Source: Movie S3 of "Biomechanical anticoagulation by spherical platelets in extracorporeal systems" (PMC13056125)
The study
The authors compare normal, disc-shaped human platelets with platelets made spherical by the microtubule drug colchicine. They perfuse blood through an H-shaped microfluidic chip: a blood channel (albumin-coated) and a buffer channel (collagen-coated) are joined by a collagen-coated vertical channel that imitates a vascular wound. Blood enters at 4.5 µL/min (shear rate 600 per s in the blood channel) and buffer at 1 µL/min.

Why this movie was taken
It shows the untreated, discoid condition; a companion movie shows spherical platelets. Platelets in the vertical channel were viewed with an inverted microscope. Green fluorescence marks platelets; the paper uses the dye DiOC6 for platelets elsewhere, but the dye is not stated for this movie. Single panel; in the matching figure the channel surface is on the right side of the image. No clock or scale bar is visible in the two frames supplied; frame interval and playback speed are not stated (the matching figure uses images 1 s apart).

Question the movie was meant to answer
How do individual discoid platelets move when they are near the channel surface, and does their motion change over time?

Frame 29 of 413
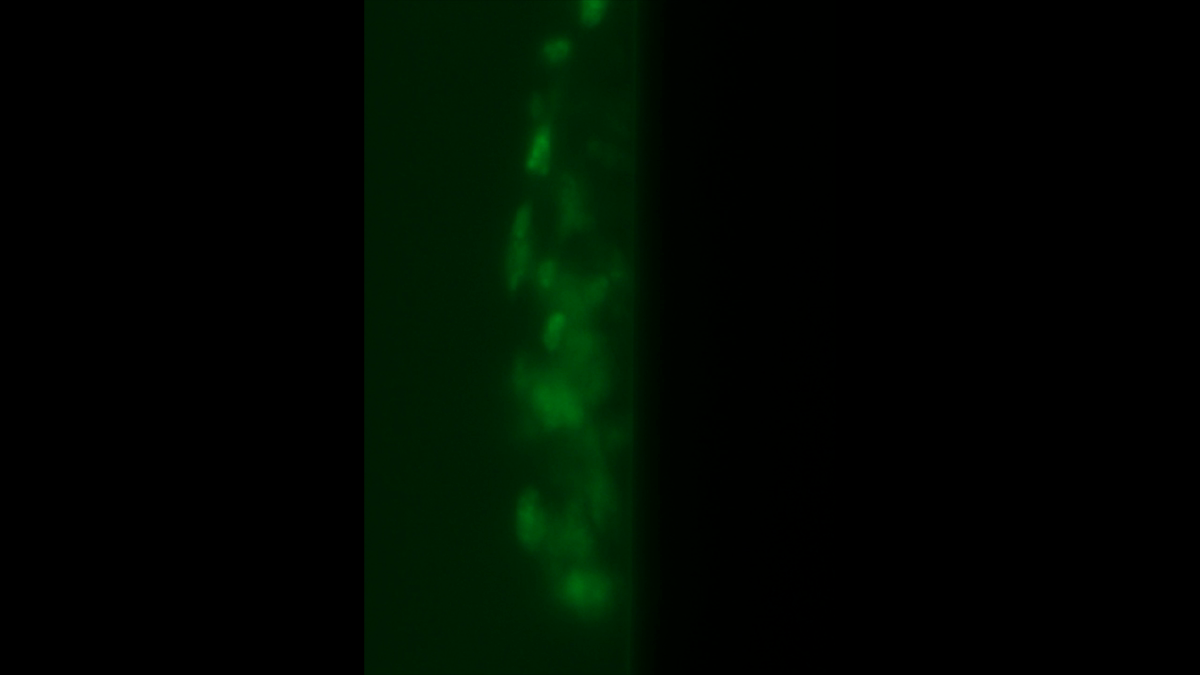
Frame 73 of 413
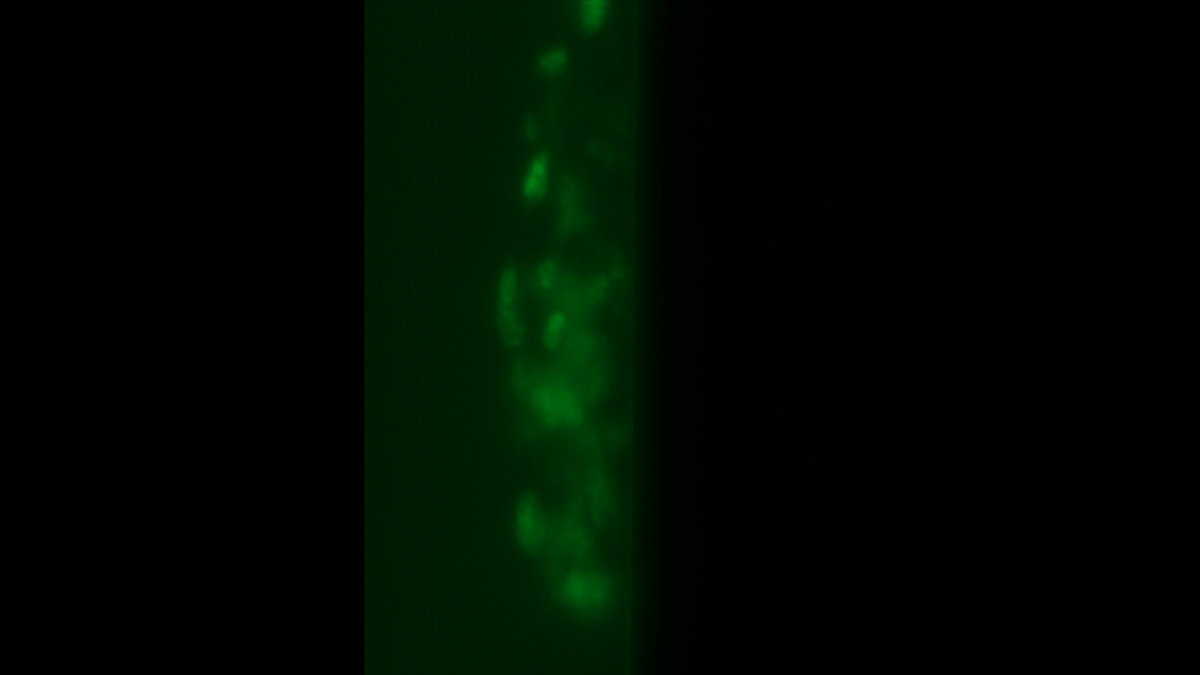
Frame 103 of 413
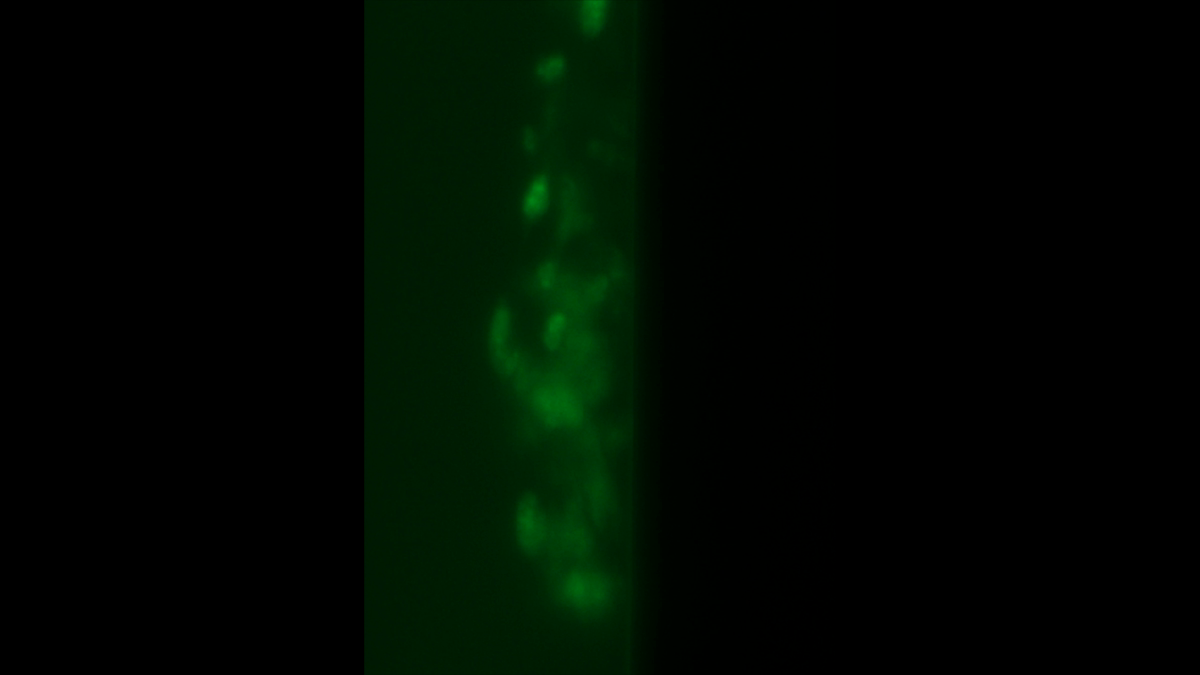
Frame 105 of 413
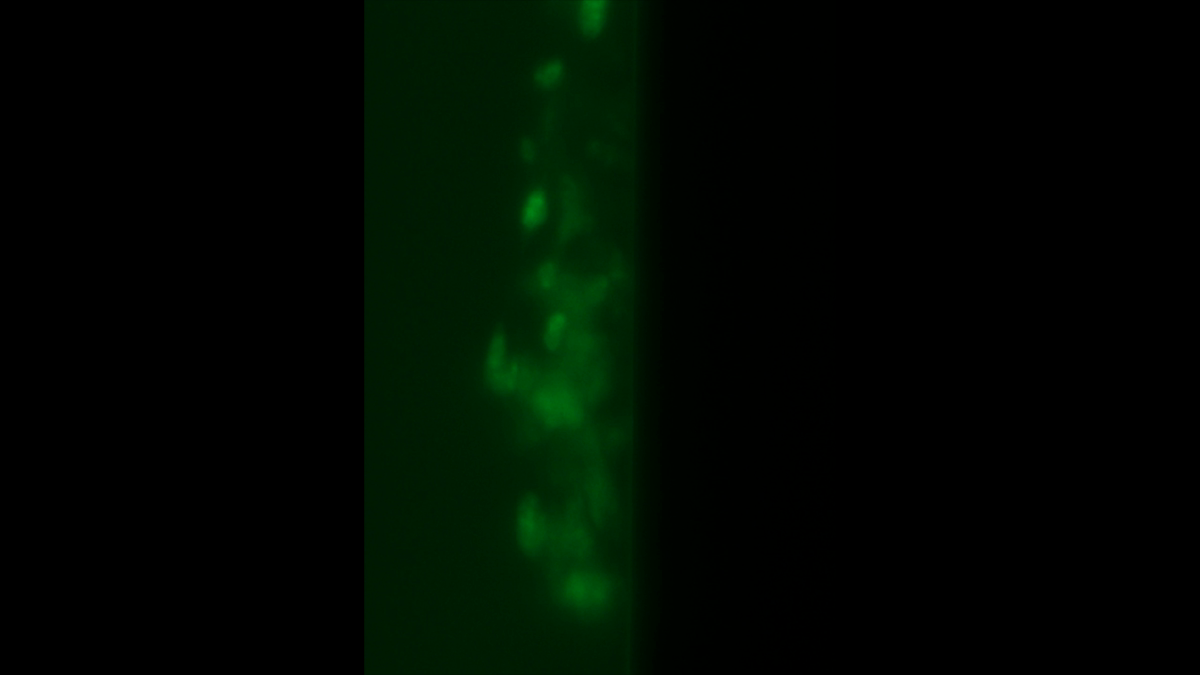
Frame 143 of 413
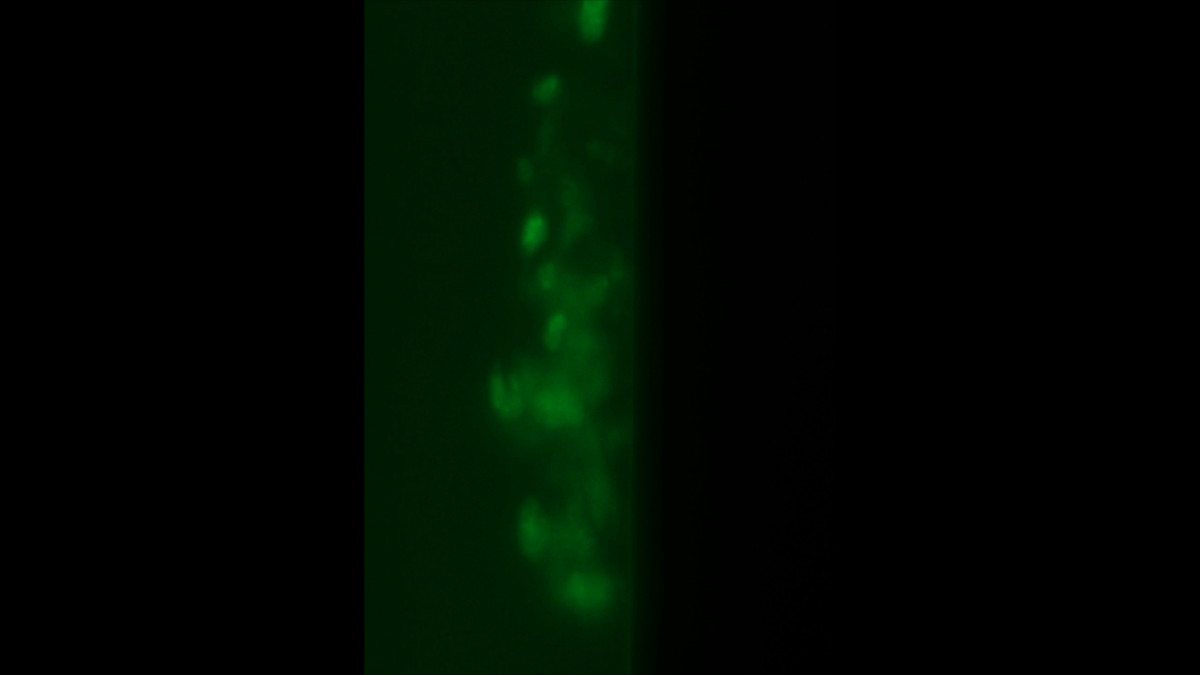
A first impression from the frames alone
A long two-part platelet profile bends, folds into a U and ends reversed about a held front. Seen: a long segmented profile arrives fast, creeps, meets the cluster with its leading end, bends (101-103), hooks (105-111), closes into a U (122-143) and by 245 lies downstream of its wallward contact with a thin strand trailing back. Established: a resting platelet is a fairly stiff disc held by a microtubule band. Inference: two linked discs hinge over a tethered front, so end-over-end reversal belongs to the pair and differs from a rigid flip. If it is one cell, it is strikingly flexible for a disc and may already be activated.

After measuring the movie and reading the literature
A long platelet body folds over its front
In one case seen in flowing blood, a long platelet-like body slowed against attached cells and appeared to fold like a hinge, its rear half swinging past its slower front until it faced the other way.

What was not tested comes first. This is one tracked body in one movie, seen from one side. No cell boundary, receptor or force was measured, so the number of cells and the cause of the fold are inferred.

Platelets reaching a growing clot are usually described as sliding, rolling or flipping as whole bodies. Here a long body folds. At frame 29 it measures about 90 by 25 pixels, roughly twice the length of the single neighbour measured. Three internal spots, linked by hand, were followed over 24 distinct images. The direction from the hinge end of the rear arm to the wallward spot swings from 16 degrees at frame 53 to 48 at 101, 96 at 115, 135 at 143 and 153 at 175. The rear arm meanwhile keeps its projected length (36-43 pixels to frame 151) and still points upstream. The front is slower: 0.45 against 1.05 pixels per frame after frame 105. By 245 the main mass lies downstream of the wallward spot. Landmark drift is at most 2.2 pixels.

Two details of the first reading change. Bending starts by frames 53-77, and the front is slowed rather than pinned.

Some measurements go against a simple two-disc hinge. The front part shortens in projection, from 48 to about 20 pixels. The total signal resembles one bright neighbour, and it dips by about 13%. The rear-tip peak at the reversal is faint. Overlap with a resident cell is unlikely, because the wallward spot travels in with the body and the signal never doubles. A rigid flip fits poorly, although tilt cannot be excluded from one view.

Two linked platelets are favoured (about 50%), from length, two-part texture and a fixed bend. One elongated or activated cell remains close behind (about 35%); the paper's scale is uncertain, as Fig 2C's bar and Fig S1I disagree about twofold. One other body, at frames 249-271, has an outer part that passes an inner one and separates, but its fold was not tracked.

None of five other movies repeats the event or fairly tests it. The paper describes sliding and adhesion, and its composite appears to follow the short neighbour. The nearest paper opened models flipping of single platelets on transient bonds. Seven searches found no folding doublet. What remains new is a hinge-like form of a familiar behaviour, in one case. Two-colour platelets imaged quickly in three dimensions would decide it.

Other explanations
1) One elongated, activated or pre-platelet-like cell with a stiff rear and soft front (about 35%). For: smooth outline, signal close to one neighbour, shrinking front part. Against: about 8 um long at the figure scale and two-part look; the scale conflict weakens this. Not excluded.
2) A rigid body turning out of plane, projection making the U (about 8%). For: A-C and A-B distances shorten. Against: the rear arm keeps length and direction to frame 151 while A-C turns about 125 deg. A single view cannot fully exclude it.
3) A straight passing platelet overlapping a resident cell, the first reader's refuter (about 4%). Against: spot C moves 51 px with the arriving body over frames 53-101 and remains the wallward strand; background-subtracted signal does not double. Caveat: spots were linked by hand.
4) Leukocyte or other dye-positive cell (about 3%): no marker excludes it.
5) Drift, splice, compression or focus artefact (under 1%): drift is small and motion continuous, although late blur weakens the end state.

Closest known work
Nearest paper opened: PMC4084525 (passages), a model of deformable platelets which, citing experiments, describes transient GPIb-alpha/vWF bonds that slow platelets and cause flipping and pausing on a surface. Same: end-over-end motion about a slowed contact. Different: single platelets in simulation; the passages read show no fold of a long two-part body. Left as new: only the hinge-like form, in one body.
Not opened (search openings only): PMC5860797, marginal band coils out of plane on agonist activation, no flow-driven fold in the opening; PMC7614665 and PMC3667798, preplatelets/proplatelets, relevant to an elongated single body; PMC13385270, anchored platelet tethers under flow.
Seven searches found no doublet folding over a slowed front, but they match titles and abstracts only.

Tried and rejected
Whole-object ellipse angle: mask merges with other cells late and the angle is a poor fold measure. Bright-arm segmentation at 0.65 of maximum: contaminated by the neighbour at frames 93-101. Integrated brightness as a cell count: inconclusive, and if anything compatible with one cell. Spot detection in the second event: spots not linkable across the change at 249-255, so no fold angle is claimed there. Absolute speeds: not given, since playback rate is unknown and the paper's scales conflict.

